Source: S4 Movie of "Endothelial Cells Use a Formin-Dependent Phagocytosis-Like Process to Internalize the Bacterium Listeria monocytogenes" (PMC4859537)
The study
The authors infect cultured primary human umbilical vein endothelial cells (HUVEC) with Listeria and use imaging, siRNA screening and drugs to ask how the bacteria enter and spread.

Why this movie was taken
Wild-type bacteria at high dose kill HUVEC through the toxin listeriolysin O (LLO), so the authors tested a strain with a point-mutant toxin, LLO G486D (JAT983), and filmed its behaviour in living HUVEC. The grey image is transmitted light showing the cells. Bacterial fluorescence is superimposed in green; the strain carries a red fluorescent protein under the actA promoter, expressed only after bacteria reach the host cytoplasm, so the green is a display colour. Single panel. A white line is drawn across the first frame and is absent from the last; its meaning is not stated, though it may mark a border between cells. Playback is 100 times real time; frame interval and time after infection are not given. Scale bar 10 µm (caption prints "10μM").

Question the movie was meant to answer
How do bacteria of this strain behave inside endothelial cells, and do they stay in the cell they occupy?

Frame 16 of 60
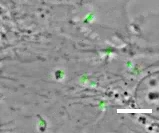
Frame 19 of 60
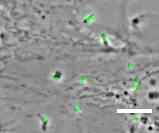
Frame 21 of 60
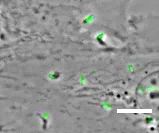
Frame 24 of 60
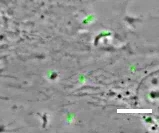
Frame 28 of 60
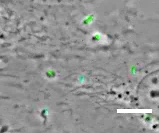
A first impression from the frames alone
One bacterium passes the border, bends and shortens beyond it, then leaves with a new tail: a candidate complete cell-to-cell transfer. Seen: fast approach, braking at the edge (16), rod beyond it (19), bent dark segment (21-24), shortened assembly (28), re-lengthening (29-33), swing back to the border (34-36), compact rod at the authors' arrow (38), streak on the opposite side (40). Established: Listeria spreads by protrusion, engulfment, LLO/phospholipase-dependent escape and renewed ActA motility. Inference: this order matches transfer, so the weakened toxin may still permit spread between living endothelial cells. No pinching-off is seen, and the swing back could mean the bacterium was never sealed off.

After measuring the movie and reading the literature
Listeria pokes next cell, possibly gets in
In one event, a bacterium crosses the visible border between two blood-vessel cells, swings about on a dark tail, returns to the border and then glides off on the far side; the authors already present this as a successful transfer, but the film cannot show whether it was ever sealed off from its first cell.

This movie cannot decide the central question. Whether the bacterium was sealed off from its first cell needs a membrane label or depth information, and how long the event took needs the frame interval. None is available. What follows concerns one bacterium.

Listeria pushes itself through host cells on an actin tail and can push out a membrane finger that a neighbour may take in. The first reader saw one bacterium cross a border, bend, shorten and leave with a new tail, and read it as a candidate transfer.

The movement is real. The bacterium is followed without a break from frame 15 to 60. It slows at the border line, crosses at about 16-18 and is 4.6 um beyond it at frame 20. Its dark tail arcs round; bacterium plus tail measures 6.3 um at frame 24, 2.1 at 26, 7.0 at 31 and 2.6 at 37. At 35-36 it is back on the line. At 37-38, by the authors' arrow, the tail changes ends and the bacterium travels 10.6 um leftward. Two details fail: the origin at the perinuclear granules hangs on one 5.9 um jump, and the streak at frame 40 trails along the border rather than lying opposite it.

Bending and shortening say little about transfer. One of two dark-tailed bacteria examined inside the lower cell also curls, shortens, regrows and reverses; the other rotates. Only the final position informs. The border moved up to 2 um on the right, so the bacterium departs just 0-2 um from it, reaching 3-4 um beyond later, when the line is faint. I put the upper cell at about 0.6 and a bacterium never sealed off at about 0.33.

The claim is already the authors'. The caption calls it 'successful transfer' into 'an adjacent uninfected cell', and the text cites it for internalization. That the weakened toxin permits spread rests on their population data, including an actA mutant (S2 Fig), not on this film. In S5 one neighbour gains bacteria, but I followed none individually; no repeat was traced in S2, and the wild-type movie was not compared. 'Uninfected' is not evident: a green rod sits above the border in 60 of 60 frames.

The nearest independent paper I opened reports transfers of about 47-73 min in HeLa. This film probably spans minutes, on an assumed playback rate. A fast, reversible route is conceivable; one untimed event cannot support it. What remains new is a description and a control that weakens its middle steps as evidence.

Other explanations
(1) Never sealed off, about 0.33: the protrusion returned and the bacterium re-entered its original cell, then ran along a thin overlapping margin. For: return to the line at 35-36; border up to 2 um higher on the right; dark band near y=41 at x=60-75 from about frame 28, before the bacterium runs there. Against: the visible line at x=60-75 stays 3-4 um below it, so the margin would have to be unseen. Untested without a membrane label. (2) Protrusion above the upper surface rather than inside the neighbour during 18-36: compatible with either ending. For: bright halo, free swinging as in the lower-cell control, similar turning over a thin smooth area in S2. Untested without z. (3) Identity swap: under 0.05 after frame 15; a real possibility at 13-14. (4) Display or compression artefact: colour fringes and cyan tint are display effects, but the phase-dark rod moves with the green; rejected.

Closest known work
Nearest: PMC4859537 (source, opened), same movie and same claim; nothing new remains about transfer itself, only the frame-by-frame account. PMC12421892 (passages read): donor and recipient membranes labelled live in HeLa, protrusion to vacuole to escape, about 73 min canonical and 47 min non-canonical; differs in cell type, wild-type or deletion strains, membrane labels and timing; the return to the border was not found in the passages read, which is not proof that it is unreported. PMC3154492 (passages read): protrusions that resolve or fail to, HeLa, cytosolic speed about 0.1 um/s. PMC3728924 (passages read): review. PMC1785326 (Robbins 1999) not available, so earlier live descriptions of such steps could not be checked. PMC12165337 (abstract only): Shigella protrusions become vacuole-like while still tethered, relevant to rival 1.

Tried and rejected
Bending or shortening as a sign of engulfment: rejected, 1 of 2 lower-cell controls does the same. Fixed frame-1 border: replaced by the tracked line, which reduced the claimed distance. Micrometre values in a check used 0.25 um/px and are about 12% too low; corrected here. Upper-left registration failed (shifts to 21 px), not used. Border tracking at x=80-92 in frames 43-48 is invalid. Movie timing metadata: none found. Robbins 1999: two ids tried, not open. Not done: counting border crossings in S1, S2 and S3; wild-type comparison.

